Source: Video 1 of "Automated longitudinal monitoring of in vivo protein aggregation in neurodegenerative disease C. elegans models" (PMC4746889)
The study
The authors build a microfluidic platform that sorts, cultures, reversibly immobilises and images individual C. elegans, and use it to follow protein aggregates in worm models of human disease.

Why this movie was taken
It belongs to the description of how worms are loaded into the chip without built-in active valves. It shows living L1 larvae (first larval stage; strain not stated) in the chip design with 32 culture chambers, made of flexible silicone (PDMS) on a glass coverslip. The connecting channels have a nominal section of 8 × 14 µm. Liquid is driven by computer-controlled syringe pumps, and loading uses 1 s inflow pulses of 2 µL. The single grey-scale view appears to be transmitted brightfield, with no fluorescent marker. The gaps between the rectangular blocks are probably the channels, but the frames carry no labels. There is no clock or scale bar; frame interval and the timing of any pulse within the movie are not stated.

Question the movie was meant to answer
How do the larvae and the channels behave when inflow is applied, and does either change over time?

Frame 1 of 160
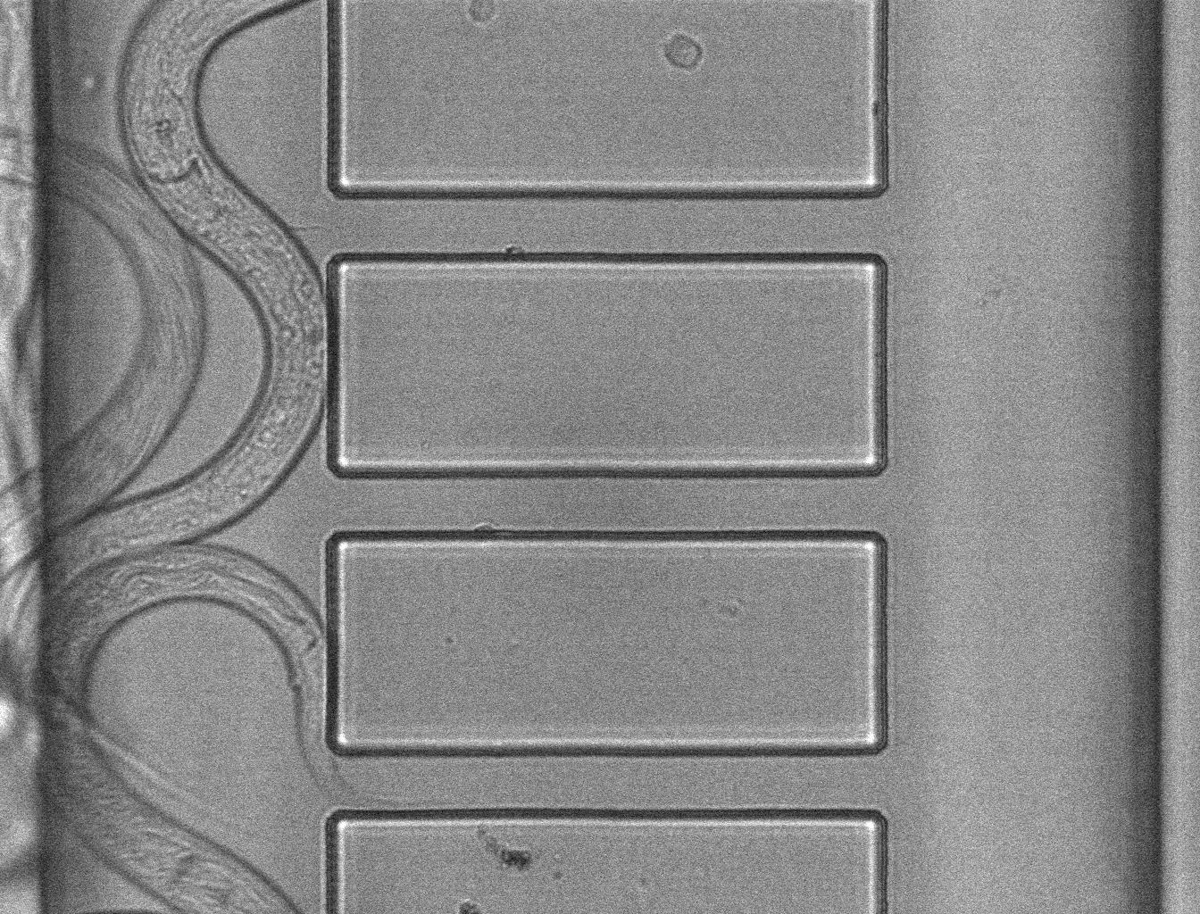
These L1 larvae are soft, pressurised tubes: a flexible cuticle surrounds body-wall muscle, gut and fluid, so the body bends easily and can be squeezed to some extent. In C. elegans, alternating dorsal and ventral muscle contraction normally produces the travelling bends of swimming and crawling. The gaps between the PDMS blocks probably act as passive gates, narrow enough to hold back a larva under gentle conditions. The experiment asks whether an inflow pulse can push larvae through, by deforming the animal, the elastic channel walls, or both.

At this moment the larvae are crowded on one side of the gates, and no body occupies the visible channels. The sharpest larva is curved in an S and rests against a block face; its trunk is slightly wider than the neighbouring gap, so entry would need compression or channel widening. Its rounded structure with a dark centre is probably the pharyngeal terminal bulb and grinder, followed by granular intestine, which places the head beyond the upper edge of view. Another larva's body tapers to a fine tail that reaches into a channel mouth, where its thinness lets it fit. The smooth bends suit active, living animals, but one frame cannot separate muscle-driven posture from crowding or flow, nor show whether inflow is on.

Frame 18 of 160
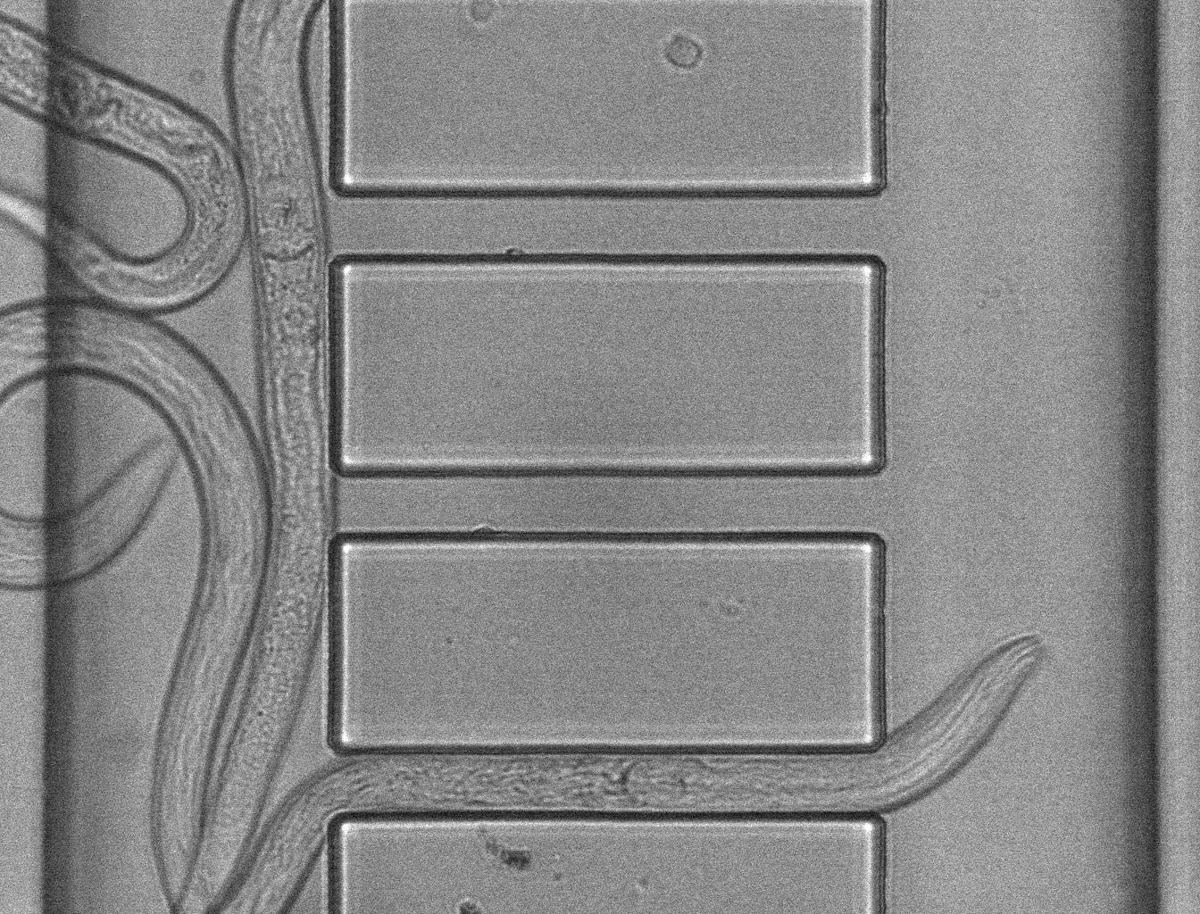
A larva is now passing through a gate head first, probably driven by its own body-wall muscles, perhaps with help from flow. Before that, thin tails reached into two neighbouring channels and were withdrawn, which argues against a strong, steady inflow holding them there. A blunt head then entered the lower of those channels and moved steadily through it, and its tip has now emerged and bends to one side in the open space. The dark grinder of the pharyngeal bulb lies midway along the channel, confirming that the head leads.

The trunk lies straight and nearly fills the gap, so the walls suppress its bends; friction against them could give it grip. A soft cuticle and redistributed body fluid probably allow a snug fit. All three gates have also slowly become about 5% wider in the image, including the two without a body, so the passing larva is not what spreads them. Rising fluid pressure in the elastic PDMS could do this, although a focus drift might look similar. The S-shaped larva has straightened and slipped slightly tailward across the gate mouths without entering, so reaching a gate does not ensure passage.

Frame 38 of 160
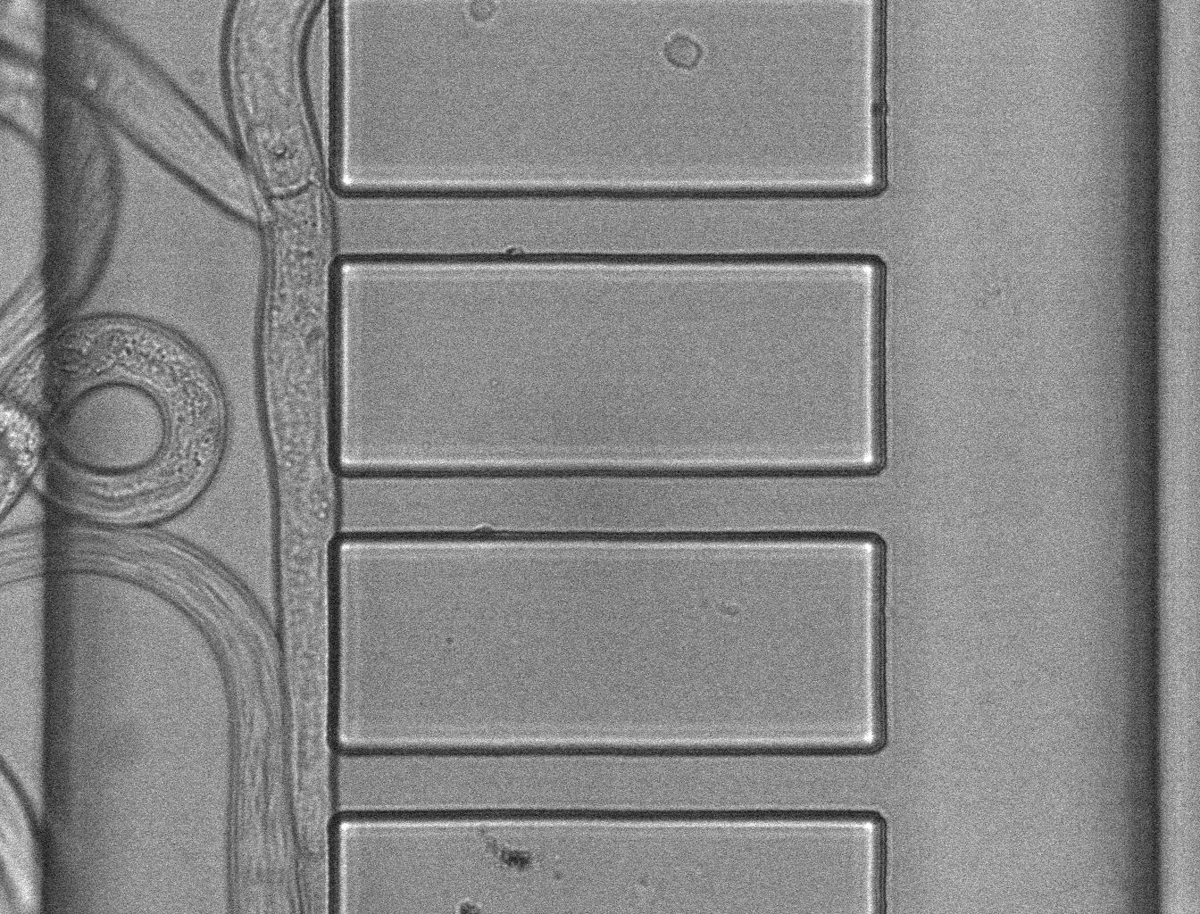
The first larva has completed its passage, and no other has followed it into a gate. One frame after its head had emerged, its body was a moving blur stretching from the channel into the far space, with only the tapering hind end still at the entrance; one frame later it was gone. This last step was far faster than its earlier advance, so a brief surge of flow probably helped. A body that fills a channel acts like a piston and takes the whole pressure drop, which could explain why the larva lying across the gates barely moved in that frame. All three gates widened slightly further and then narrowed together by about 4%, though empty, as a falling pressure could cause.

The larva lying across the gates has crept slightly headward, reversing its earlier slip; it bowed away from the blocks after its neighbours cleared, then lay flat against them again. Other larvae change rapidly from open curves to tight coils, probably through body-wall muscle contraction, with contact and flow also possible. One tail tip entered the lower gate mouth and soon left. These back-and-forth movements show no sustained inflow pushing larvae through.

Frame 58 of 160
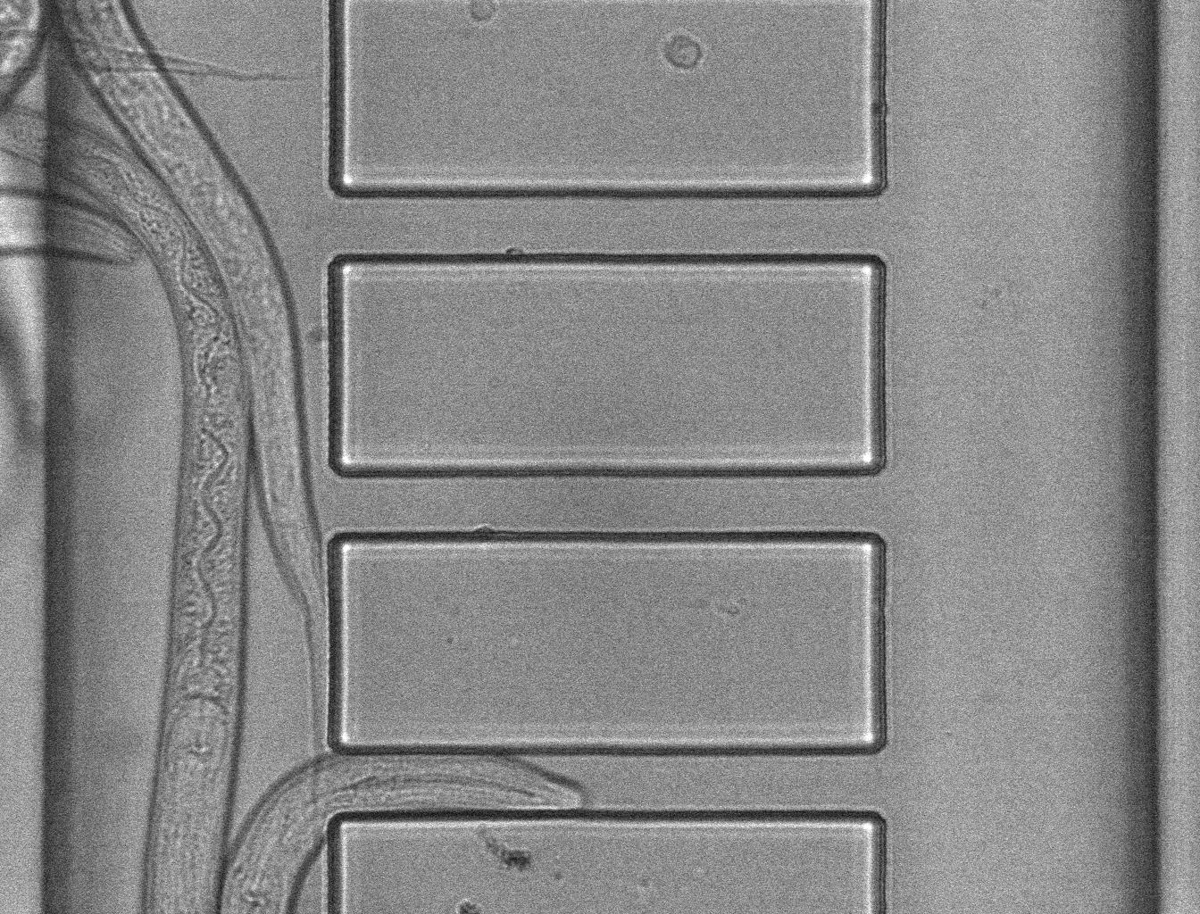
The larvae are now probing the gates head first, making partial entries that can be reversed, probably by their own muscles. One head slipped into the gap just below the middle block and was soon withdrawn. A head, perhaps the same animal's, then entered the lowest visible gate, advanced a little beyond halfway, and has now backed up slightly. The pharyngeal bulb is still outside and the trunk is sharply bent at the mouth, so the tapered front fits more easily than the body behind it; friction at that corner may also resist entry. A tail also reached into the upper gate and left.

The larva lying across the gates has crept further headward until only its hind body and tail remain beside them. A neighbour with the opposite head direction shows a zigzag gut lumen, perhaps folded as its body shortens. Such mixed directions and retreats argue against steady inflow driving transit, although brief pulses remain possible. While the crowd pressed in, all three gates widened together by about 4%, then narrowed by about 3%, which would fit a gentle rise and fall in pressure.

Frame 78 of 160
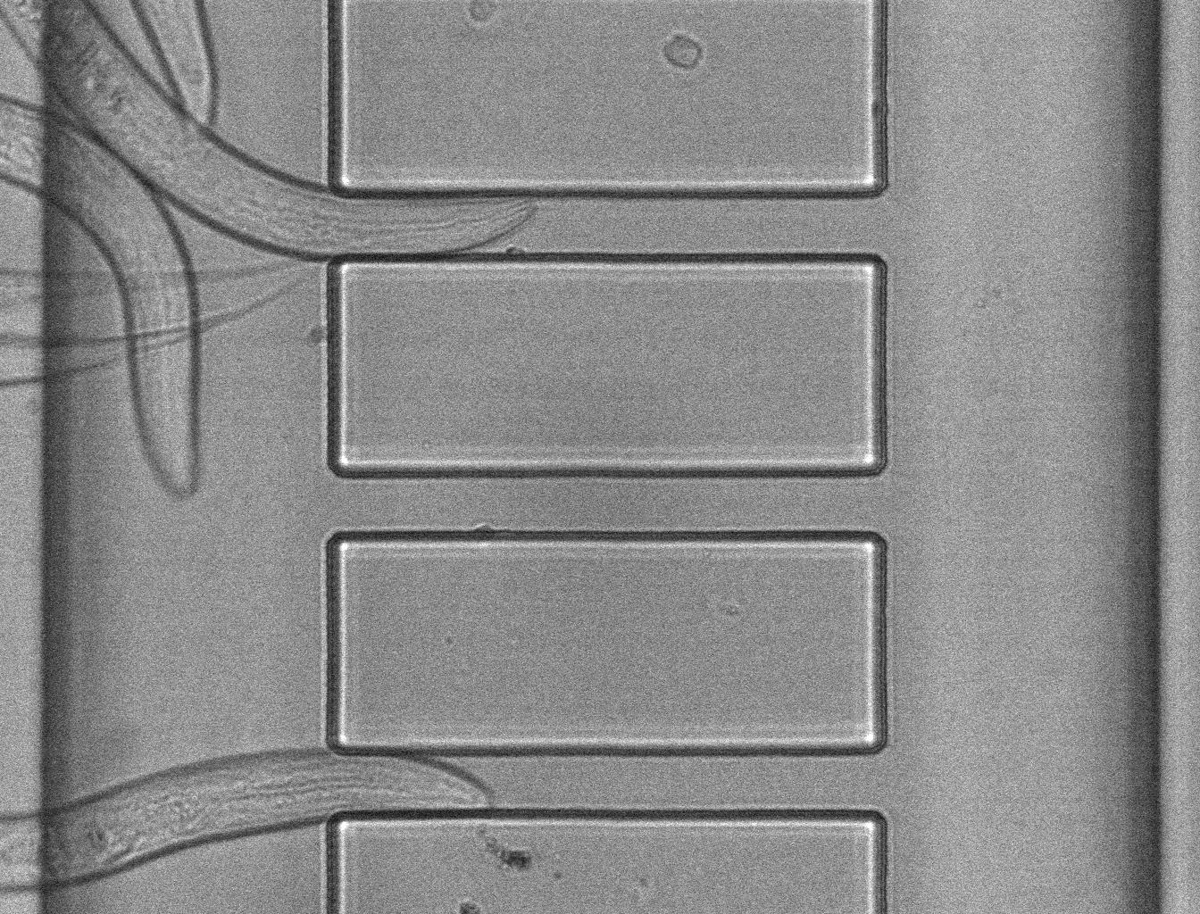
A second larva has crossed the lowest gate, and a brief inflow pulse probably helped. The sharply bent head that had stalled near halfway advanced until its tip reached the channel's end, with the pharyngeal bulb inside; one frame later the channel was empty and a blurred body lay beyond its exit. Over the same few frames another animal's tail and hind body moved backward along the whole upper channel until the tail tip reached the far space. Two larvae facing opposite ways thus moved inward together while neighbours blurred and all three gates widened by 2–3%, which fits a shared push better than independent crawling. The tail then withdrew within a few frames as the gates narrowed, probably by forward crawling.

Heads then re-entered the lowest gate, retreated and returned. Now two heads occupy separate gates, each less than halfway along, with their probable pharyngeal bulbs still outside. The lower animal's trunk is better aligned than the one that crossed, yet its head is less deep, so a sharp bend at the mouth does not decide who passes.

The zigzag gut lumen persisted as its owner straightened and bent, so my earlier body-shortening explanation looks weaker. The gates are now narrower than when the hind body filled one, so they keep no lasting stretch.

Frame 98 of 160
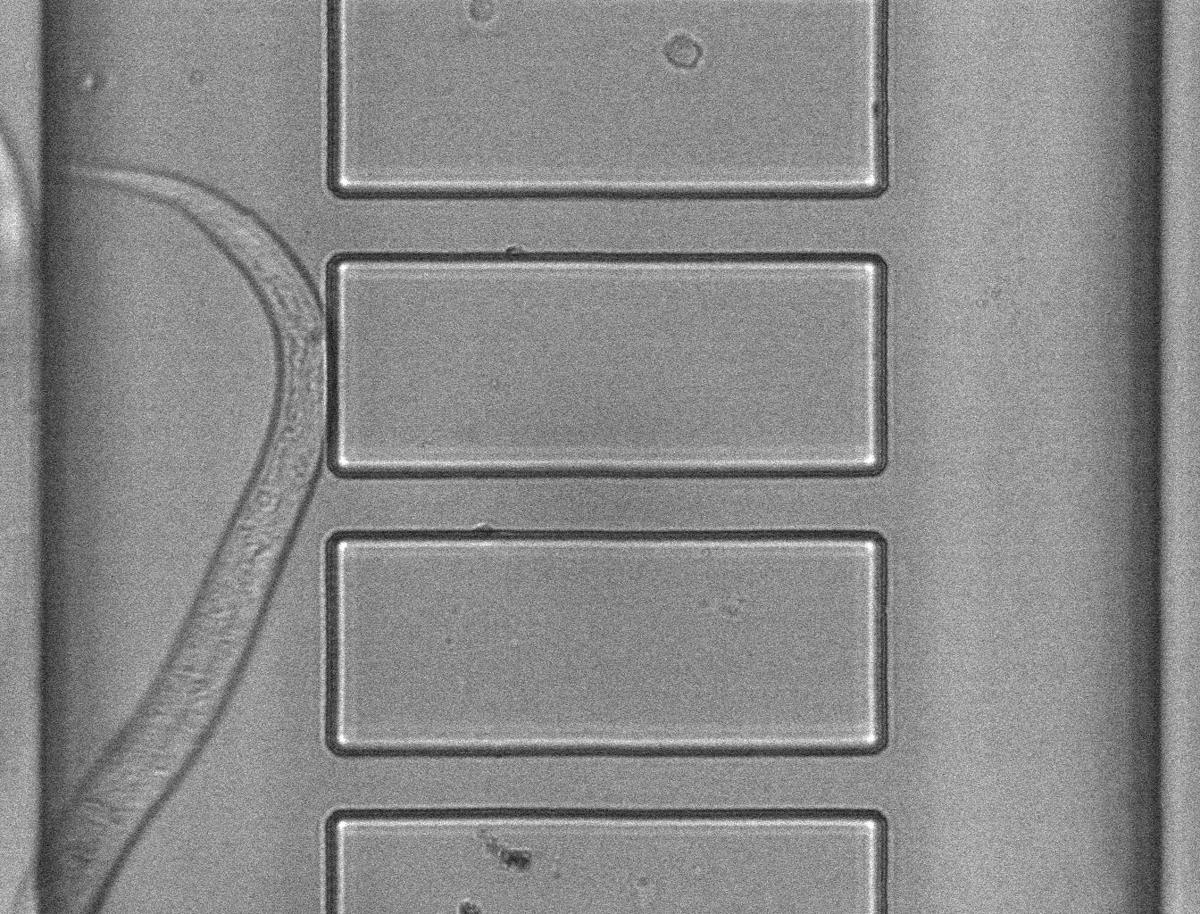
The two probing heads repeatedly lost and regained ground without visible passage, and the larvae have now left the gates. Their movements were not in step: the lower head nearly withdrew while the upper stayed in, then re-entered; later the upper backed up as the lower edged deeper. A shared inflow should push neighbours the same way, so independent body-wall muscle activity fits better, although flow could differ between gates.

The deepest entries in both gates ended roughly a third of the way along, where the widening trunk already filled the mouth. The tapered head probably wedges there, and these animals may be wider than the larvae that crossed earlier; retreat after head touch, a known C. elegans response, could also limit entry.

One larva now bows against the middle block, its tail pointing away from the gates. The gates have narrowed slowly back to the width they had at the start, so repeated wedging has caused no lasting PDMS stretch. If gate width follows pressure, this is a low-pressure spell, which would suit probing without passage.

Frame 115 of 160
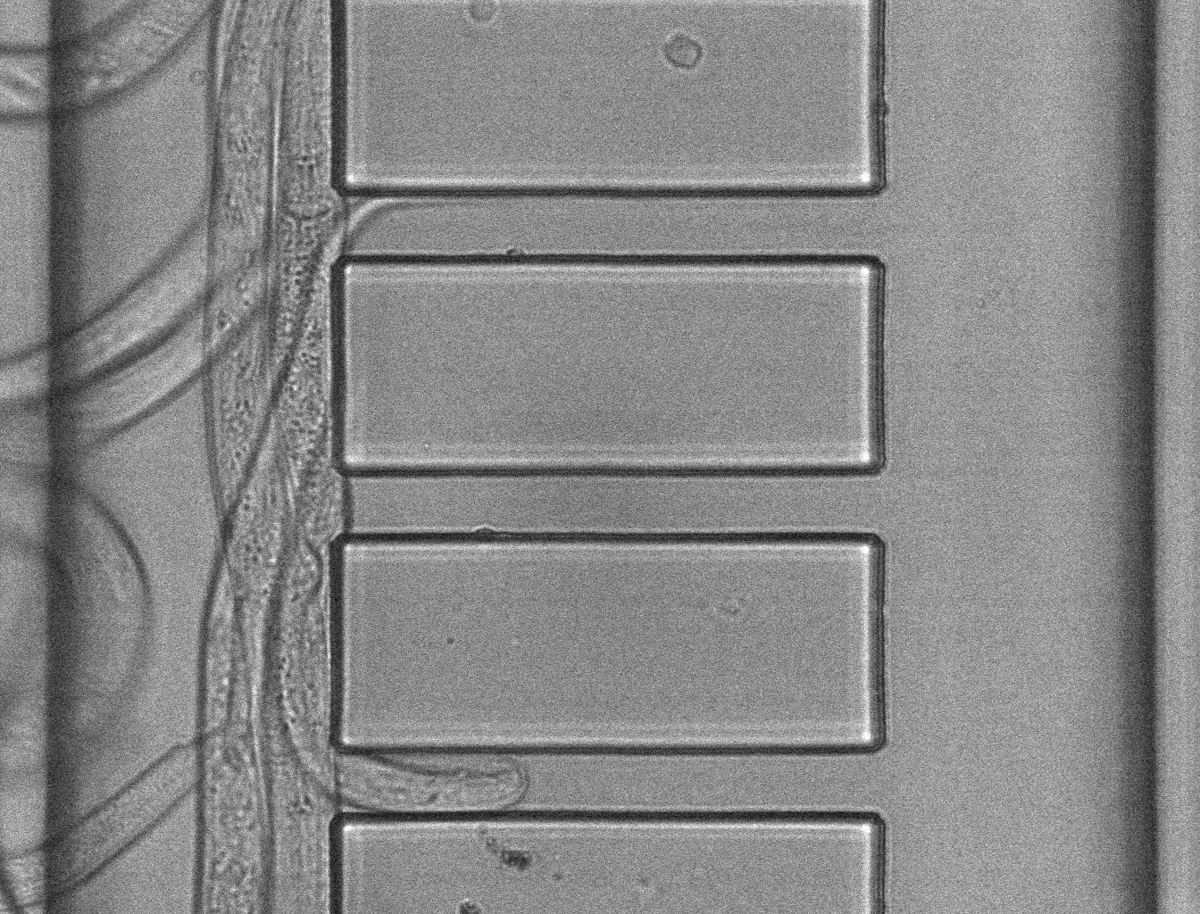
A third larva has probably crossed the lowest gate, and its neighbours are now packed against the blocks, both probably as an inflow pulse acts. Before this, a head entered the middle gate and left, another head curled against a block corner, and a tail reached into the lowest gate and withdrew. A head then entered the lowest gate to about halfway; one frame later its blurred body filled most of the channel, and in the next that larva was gone and another had taken its place. Its exit fell between frames, so rapid withdrawal is not excluded.

Now several bodies lie flattened side by side along the block faces, and one flank bulges into the middle gate's mouth, as expected of soft, fluid-filled animals pushed by a pressure difference. A fine tail trails into the upper gate. The blunt end about a third along the lowest gate is probably a hind body folded back on itself: the same animal showed that tight fold just outside the gate one frame earlier.

All three gates are about 7% wider than when the heads left, including the middle one with no body along it. Most of this came in three frames, as two heads arrived and before the packing. Fluid pressure deforming the PDMS would explain that better than wedging larvae, although a focus shift could contribute.

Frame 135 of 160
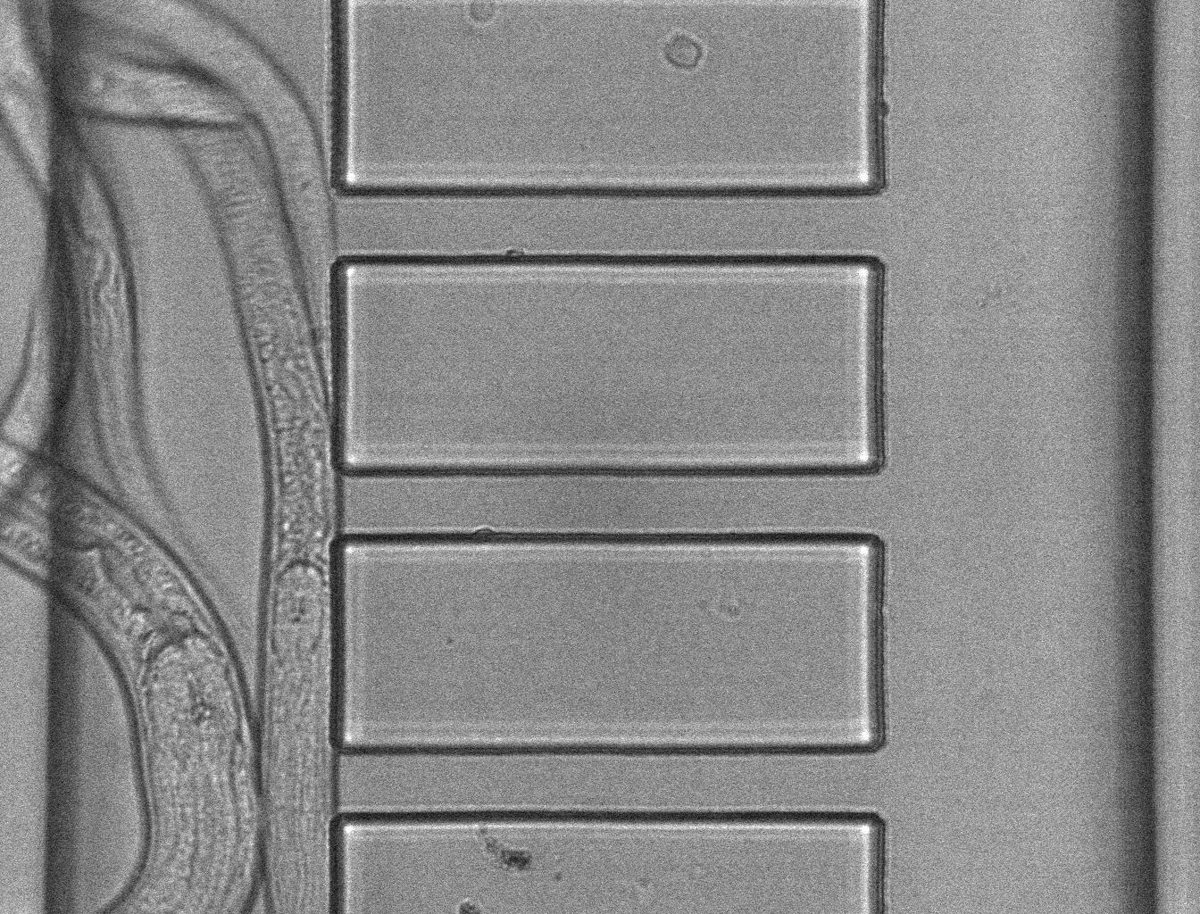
The larvae went back to reversible, tail-first probing, and one probably crossed the upper gate. They cleared the gates soon after packing, leaving one tail briefly in the upper gate. A zigzag-gutted larva, perhaps the one seen earlier, then backed its tail and hind body into the lowest gate and held there while its trunk bowed off the block and straightened. It later pulled headward, probably by crawling, trailing its tail along the block face.

As it left, a fine tail slid far into the upper gate past another animal's flank. One frame later that channel held only a faint trail and a blurred body streamed from its exit across the far space. This is probably the same animal, carried through tail first by a surge of flow, although the crossing itself fell between frames.

Two animals now lie head to the same side, each with a pharyngeal bulb visible. One roughly matches the gap; the other is much wider, so size or flattening probably affects who can pass.

All three gates narrowed by about 4% after the packing, then widened again from just before the crossing and are now slightly wider than during it. Width thus fell in the calmer spell and rose with the surge, as a changing fluid pressure would do.

